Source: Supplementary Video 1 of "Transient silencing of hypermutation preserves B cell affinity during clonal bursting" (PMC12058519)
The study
The authors use mice, imaging, sequencing and modelling to ask how germinal centre (GC) B cells combine rapid division with mutation of their antibody genes, and how mutation relates to cell-cycle stage.

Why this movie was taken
To test a CDK2 activity reporter in culture. Mouse GC B cells were sorted onto feeder cells expressing CD40L, BAFF and IL-21 (Nojima culture), with LPS and IL-4 added. H2B-GFP (green) marks chromatin. DHB-tdTomato (red; greyscale when shown alone, presumably the opening view) is nuclear when CDK2 activity is low and moves to the cytoplasm as activity rises. Images were taken every 5 min with a 20x objective. The movie opens in greyscale (scale bar 30 µm, clock 0:00:00) and ends in red and green (scale bar 15 µm, clock 4:50:00); the views seem to follow one another, and whether the clock restarts is unsure. The caption mentions no blocking antibody.

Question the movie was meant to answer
Where is the CDK2 reporter in these cultured cells over time, and does its location change around cell division?

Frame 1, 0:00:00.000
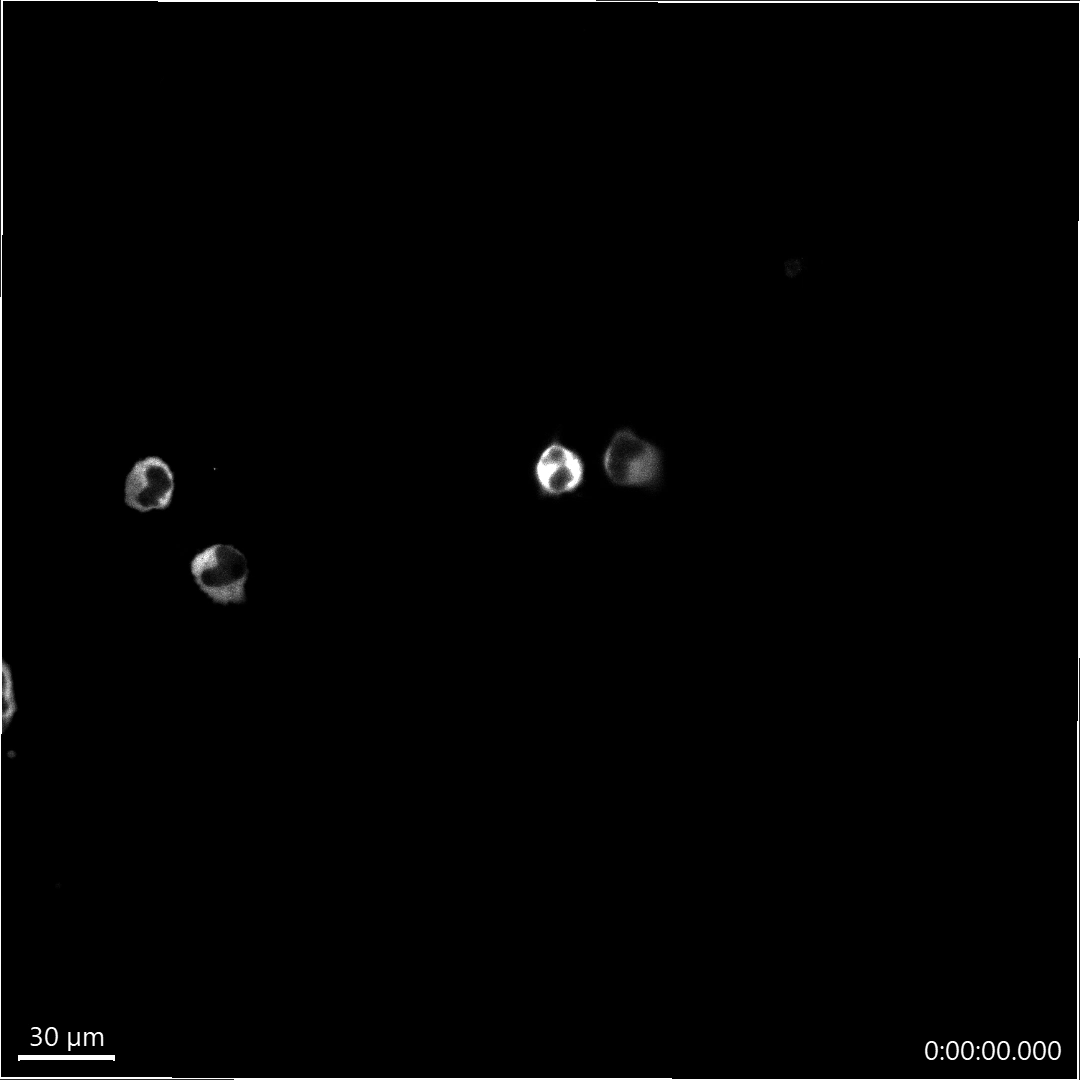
These are germinal centre B cells, which in the animal alternate rapid divisions with mutation of their antibody genes and selection by T cells. Here feeder cells supply CD40L, BAFF and IL-21, standing in for T-cell and stromal help, while LPS and IL-4 add further drive to proliferate. The reporter carries a DHB fragment, a CDK2 substrate. From work in other cells, unphosphorylated DHB stays in the nucleus; as cyclin E- and then cyclin A-bound CDK2 phosphorylates it, export outpaces import, so it shifts outward gradually from late G1 through S and G2. The movie tests whether this readout works in these B cells and resets after division.

At the start, the clearly resolved cells already appear to have high CDK2 activity: DHB-tdTomato fills the cytoplasm and is largely excluded from a dark, often indented nucleus. They are probably in S or G2, and their diameter of about 15 µm fits activated, growing blasts. One brighter cell has two dark compartments, which could be a lobed nucleus cut by the focal plane or two nuclei; without H2B-GFP in this view I cannot tell. Brightness differences between cells probably reflect expression level or focus; CDK2 activity is read from the nuclear-to-cytoplasmic balance. No cell is visibly dividing yet.

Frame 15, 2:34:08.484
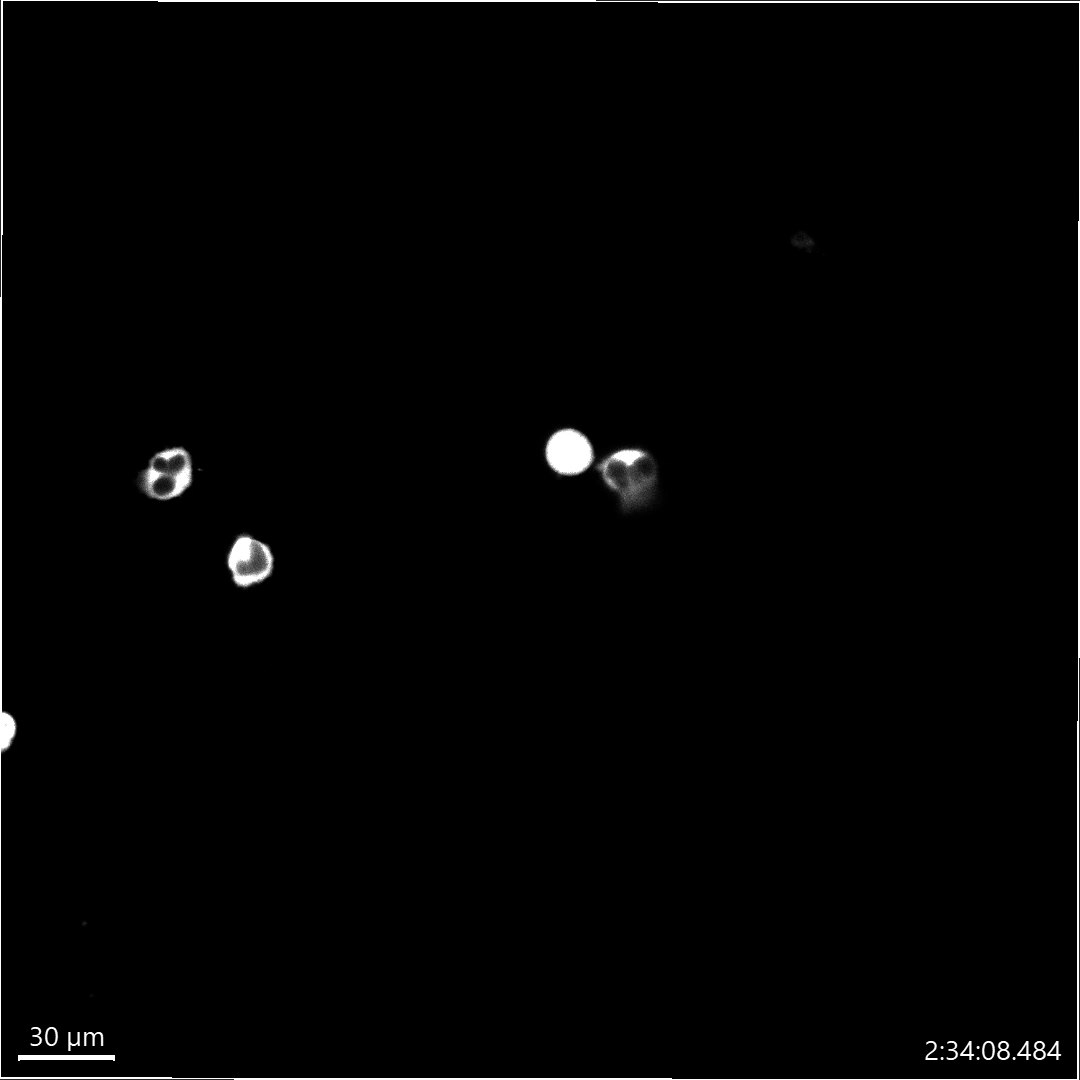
The brighter central cell has probably entered mitosis. It keeps DHB-tdTomato in its cytoplasm for more than two hours, then within about 11 minutes of 2:12 becomes a smooth sphere with only a faint nuclear shadow, and by 2:34 no dark nucleus is left. At mitotic entry, Cdk1 drives cortical rounding and dismantles the nuclear envelope, so the reporter can mix through the cell. This loss of compartments is therefore not a return of DHB to the nucleus or a fall in CDK2 activity. The cell stays about 15 µm wide, which argues against apoptotic shrinkage, but saturation hides any chromosome shadow and H2B-GFP is needed to confirm. A cell at the field edge is a bright sphere from 2:01 to 2:34; too little of it is in view to tell mitosis from a rounded, unhealthy cell.

The other three keep a reporter-poor nucleus, consistent with sustained CDK2 activity in S or G2. One goes from a single indented nuclear profile to three dark profiles without dividing, so the earlier double compartment was more likely a lobed nucleus than two nuclei. These cells also change outline and shift slightly, as motile B cells do.

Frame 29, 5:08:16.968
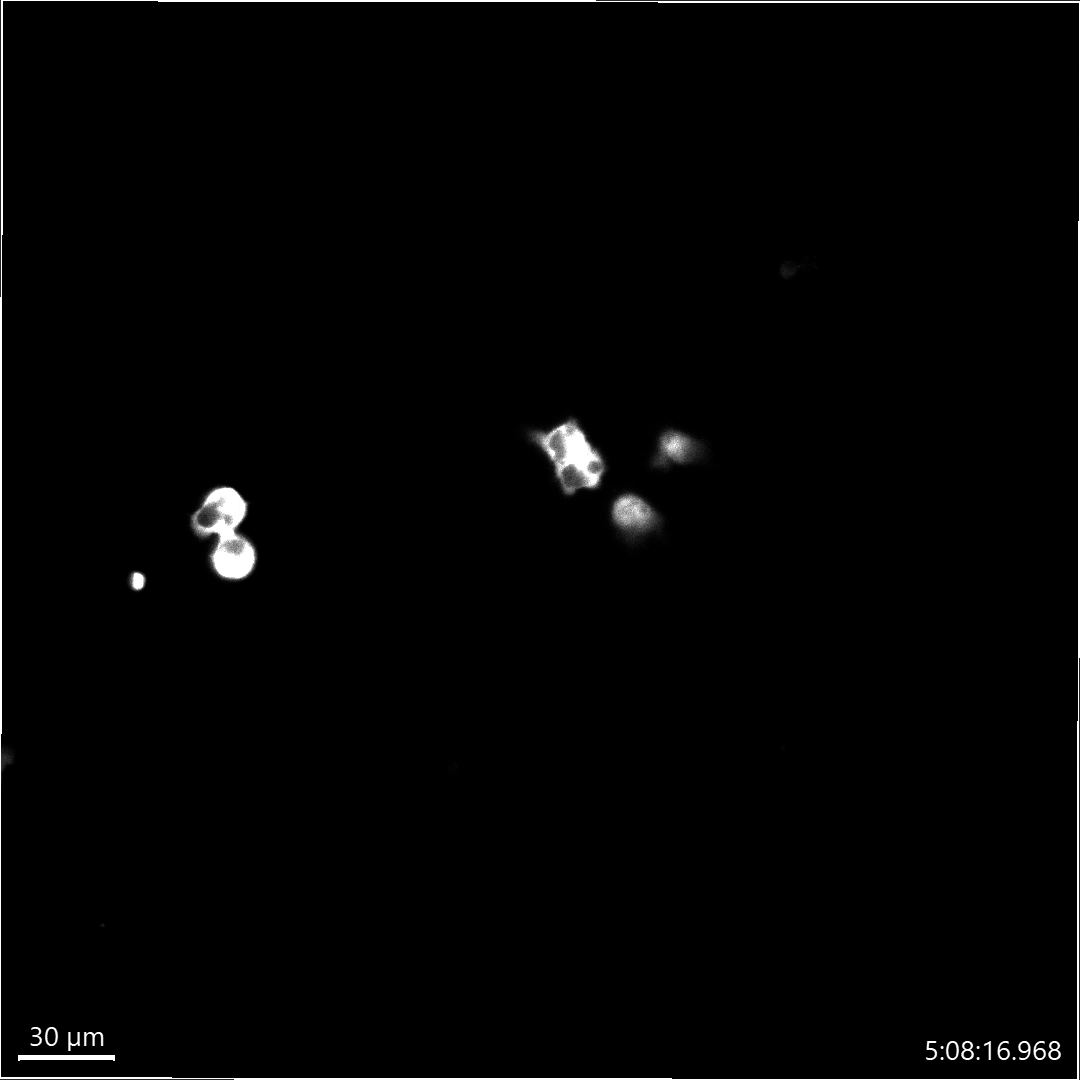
The B cells have completed two divisions in succession, and the first daughter pair already appears to be reactivating CDK2. The rounded central cell is two joined lobes by 2:45, confirming that its loss of compartments was mitosis. Its daughters first hold DHB-tdTomato throughout, as expected if CDK substrates are dephosphorylated at mitotic exit and the reporter re-enters rebuilding nuclei. Faint reporter-poor nuclei appear from 3:40, are clear by 4:02 to 4:13 and remain distinct at 5:08. A wait of only about an hour or so suggests a very short low-CDK2 phase, probably because the daughters inherit enough growth drive and cyclins to recommit quickly.

The neighbour follows: it still has a lobed nucleus at 3:29, is a sphere by 3:51, is two touching cells by 4:02 and has separated by 4:24. An hour later those daughters still show diffuse or centrally concentrated reporter, consistent with a post-mitotic reset, though both are blurred and H2B-GFP is needed to prove nuclear retention.

The bright edge cell is still an undivided sphere at 3:40, over an hour and a half after it was first seen, so it was probably rounded or dying rather than in normal mitosis.

The two cells touching at the other side are not sisters; they were separate and moved together.

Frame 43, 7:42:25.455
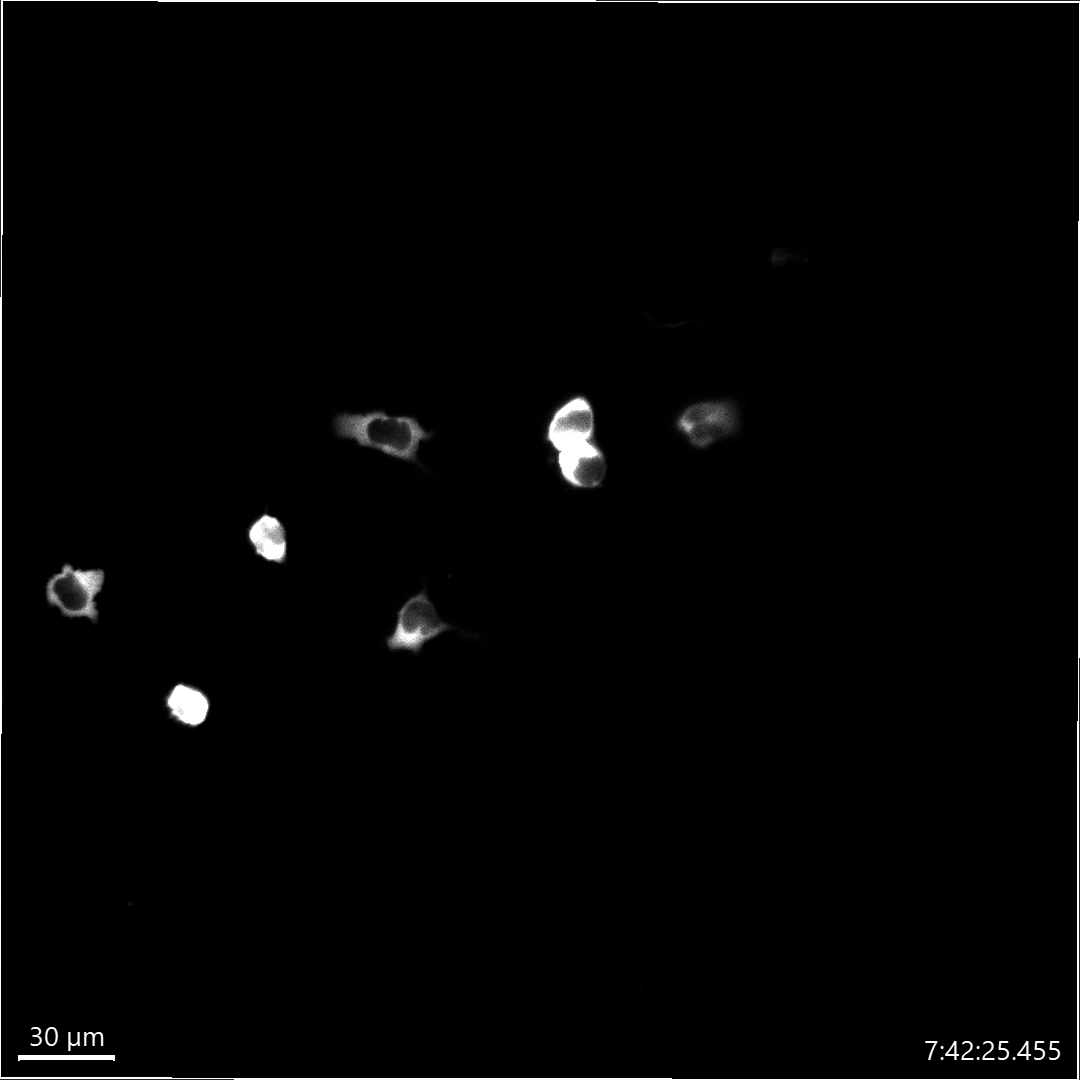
The B cells keep cycling asynchronously, and several newborns regain reporter-poor nuclei, repeating the first pair's reactivation of CDK2. The two touching cells divide independently. One is spherical at 5:30, with two small dark spots (probably residual nuclear lobes), and is two cells by 6:03. The other keeps a lobed, reporter-poor nucleus until 5:52, is a large sphere by 6:03 and is two cells by 6:36. Their newborns first carry DHB-tdTomato throughout, again consistent with mitotic-exit dephosphorylation, though saturation hides any nuclear enrichment.

The neighbour's daughters show darker nuclei around 6:03 to 6:14, about two hours after their division, so the low-CDK2 interval probably varies between one and two hours. One of them then crawls past the first daughters as a dim, spiky cell. The first daughters still exclude reporter at 7:42, probably advancing through S phase.

After 6:47 the four new siblings scatter. One spreads into a dim, spiky cell and shows a reporter-poor nucleus by 7:20, and another does so by 7:42, roughly three quarters of an hour to an hour and three quarters after birth. The other two remain bright, so newborns from the same hour probably differ in how soon CDK2 rises, or in how soon they spread enough to show it.

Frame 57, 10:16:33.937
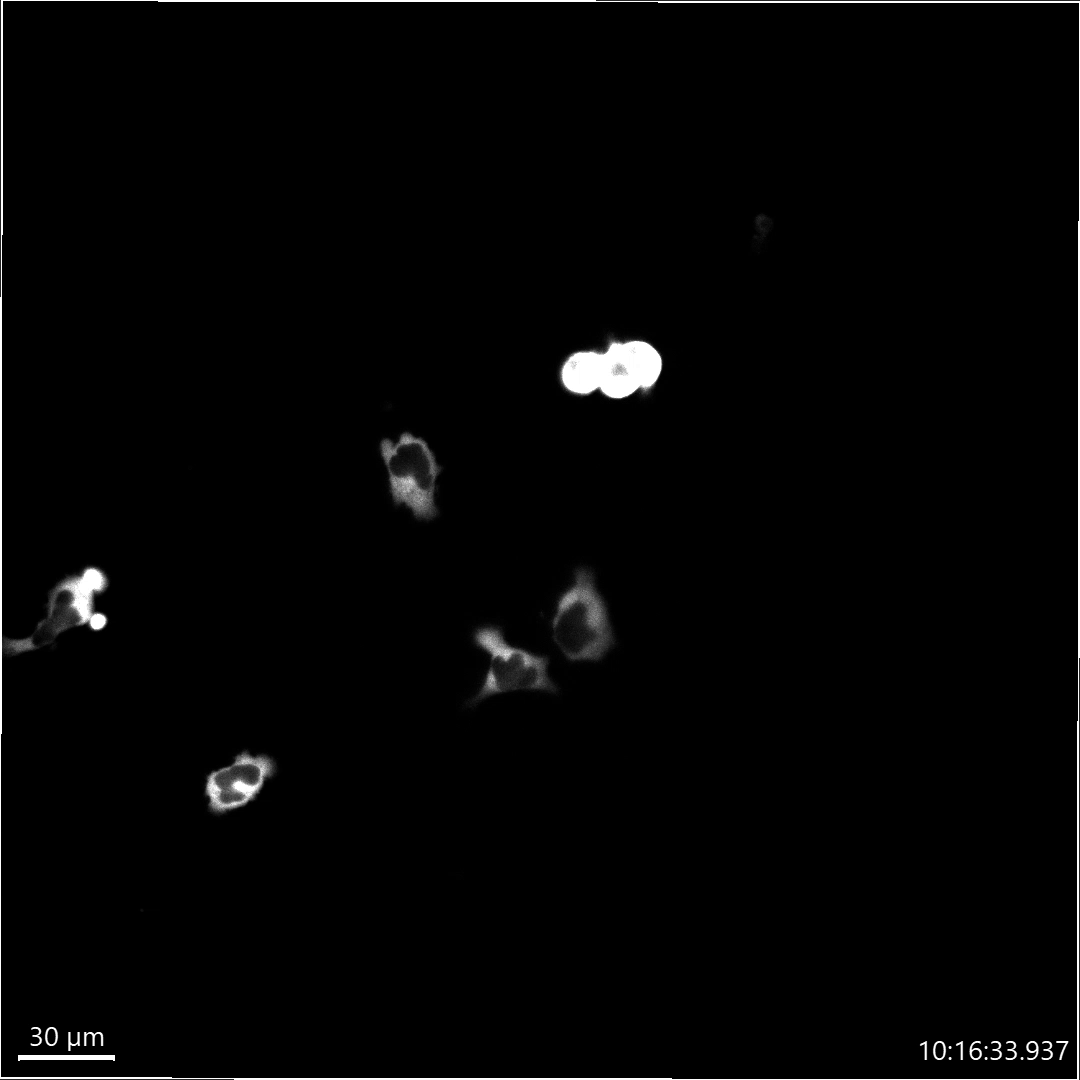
No B cell clearly divides in this interval; instead, the late-born cells restore CDK2 activity. The two that were brightest at 7:42 show reporter-poor nuclei by 7:53 and by 8:04 to 8:15, roughly one and a quarter to two hours after the earlier divisions, although crowding makes their tracks provisional. One reaches a dimmer spread cell by 7:53, and the pair later separates, so their two nuclei reflect contact, not a new division. Both become dim as they spread, suggesting that brightness follows cell thickness and focus. Their lobed nuclei probably deform as they crawl.

The first daughters round up by 8:59, about six hours after birth, and a third cell joins them by 9:10. Mitotic entry is possible, but small dark centres persist in some, and over an hour without division also allows detachment or stress.

At the edge, a cell carries two bright 5–7 µm spheres, probably large blebs or apoptotic fragments; their origin is unclear.

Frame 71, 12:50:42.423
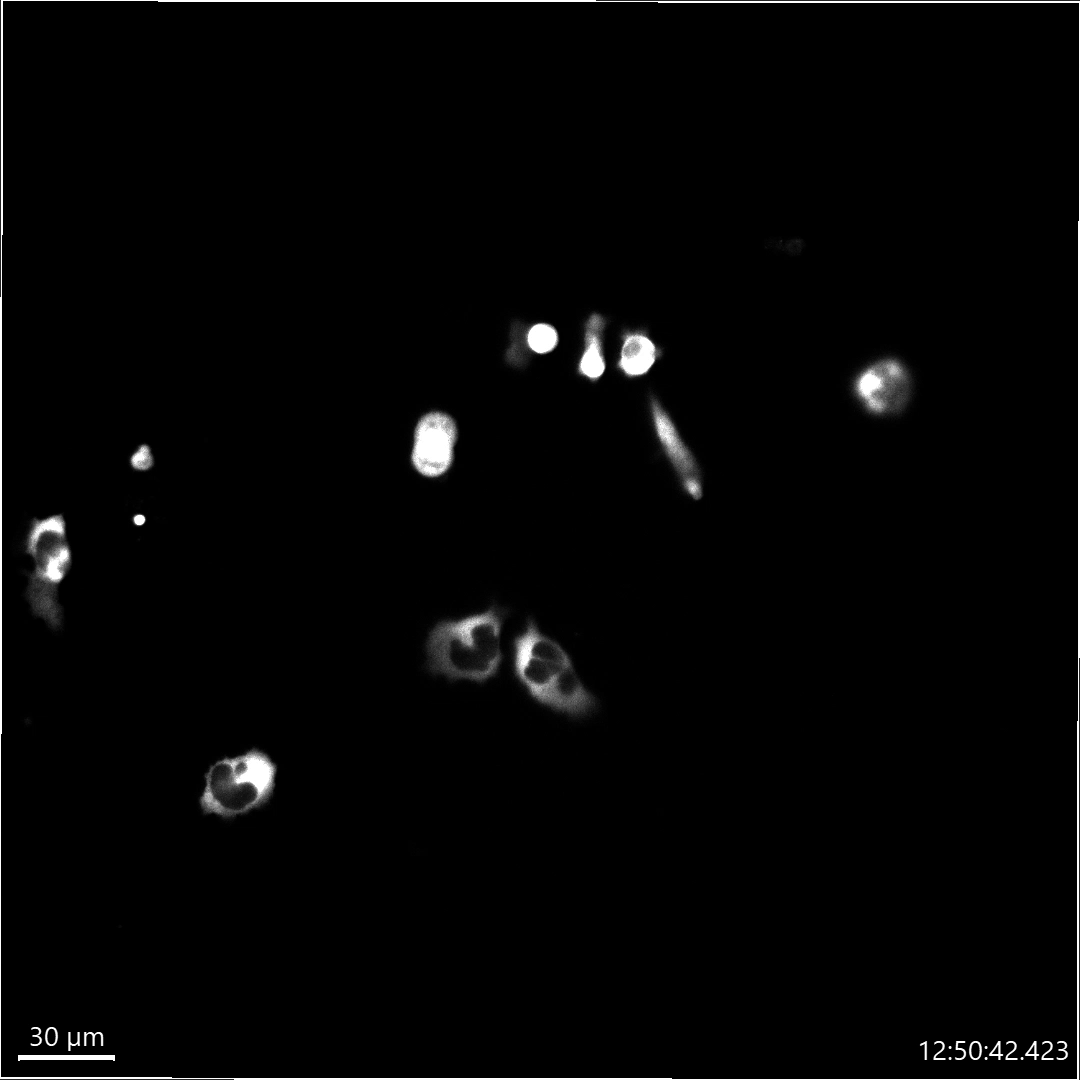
The B cells begin another wave of division, and the rounded cluster resolves as cycling cells. At 10:38 these cells still have reporter-poor nuclei, so their earlier rounding was probably loose attachment in interphase, not prolonged mitosis or terminal stress. One becomes a sphere without a visible nucleus at 10:49 and is two small spheres by 11:00; another still shows a nuclear profile at 11:22, loses it by 11:33 and splits by 11:55. The third crawls away undivided by 10:49. If the dividing cells are the first daughters, as their unbroken contact suggests, their cycle lasted roughly 8 to 9 hours, although crowding weakens that lineage.

The newborns again carry DHB-tdTomato throughout. About two hours after the first split, one sibling shows a darker centre, suggesting CDK2 is rising, while its spindle-shaped sister remains diffuse.

A separate cell excludes reporter from a lobed nucleus at 12:39, then only 11 minutes later is a slightly waisted, 20 µm oval filled with reporter, probably in anaphase or early cytokinesis, so mitotic entry and chromosome separation are fast. The two crawling cells below touch and part with reporter-poor nuclei throughout. The edge cell leaves its bright spheres behind, supporting shed fragments.

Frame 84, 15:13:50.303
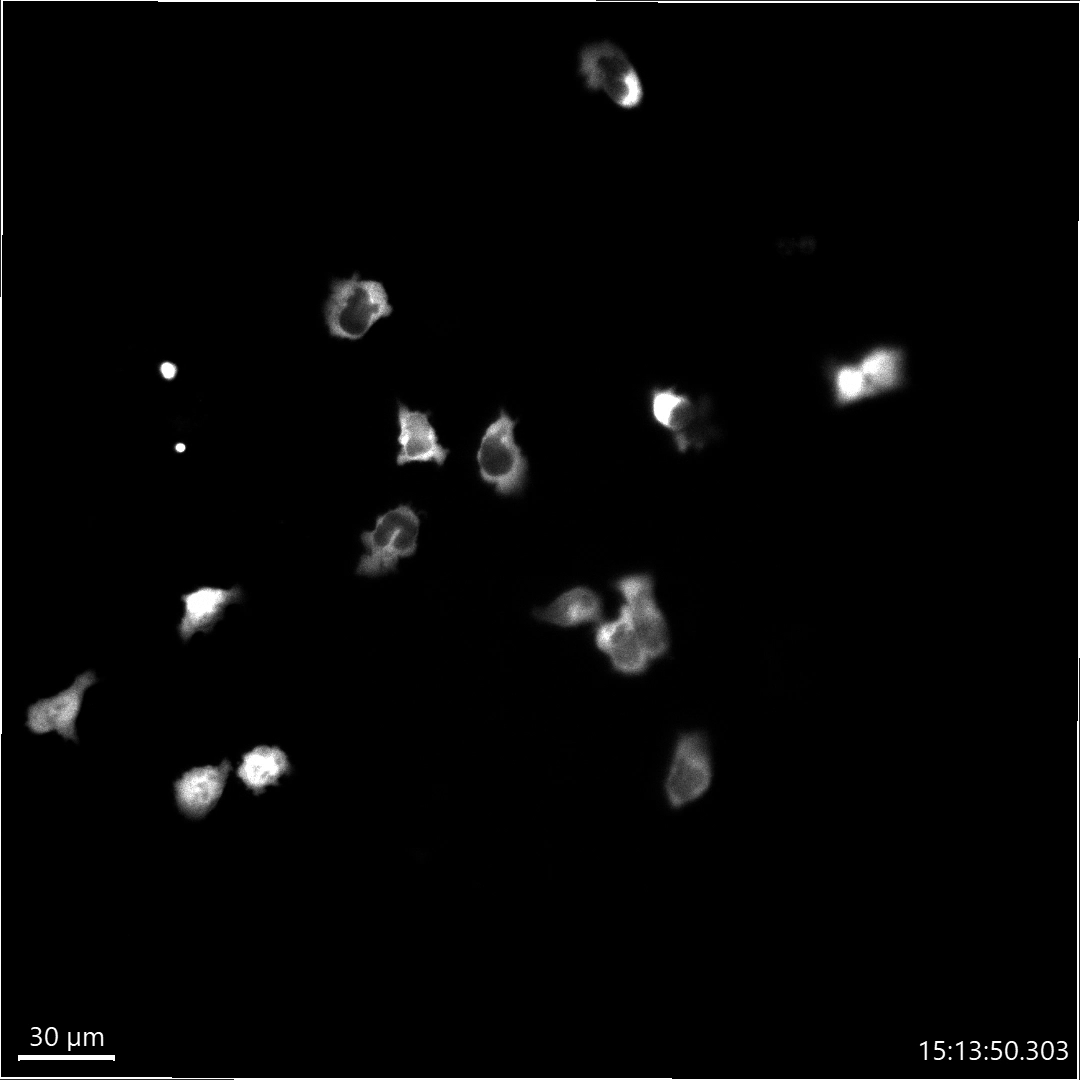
The B cells go through a burst of mitoses, and CDK2 reporter location follows the same sequence in each. The waisted oval cell is two cells by 13:01, confirming cytokinesis. The two crawling cells still exclude DHB-tdTomato from lobed nuclei at 13:23, are spheres filled with reporter at 13:34 and have become four cells by 13:56. The lower edge cell fills with reporter by 14:18 and its neighbour by 14:29; both have divided by 14:40. A blurred cell on the opposite side loses its nuclear shadow by 14:40 and probably divides by 15:13.

Exclusion is lost within about 11 minutes, fitting nuclear envelope breakdown, but returns slowly. From 13:12 to 13:45 the reporter concentrates in a nucleus-sized patch in one of the oval cell's daughters, about twice as bright as the cell rim at 13:23, before evening out by 14:07. This is a direct sign of re-import and low CDK2 after birth, although the thicker cell centre contributes. The nucleus is darker by 14:51 and distinct at 15:13, about two hours after division; the crawlers' daughters show only weak exclusion after 1.3 hours, and the newest remain diffuse or centrally bright. The earlier spindle-shaped sibling excludes reporter by 13:12, so its CDK2 rise probably lagged its sister's only briefly. Near-synchronous neighbours may be sisters sharing inherited cycle timing, but I cannot establish their lineage.

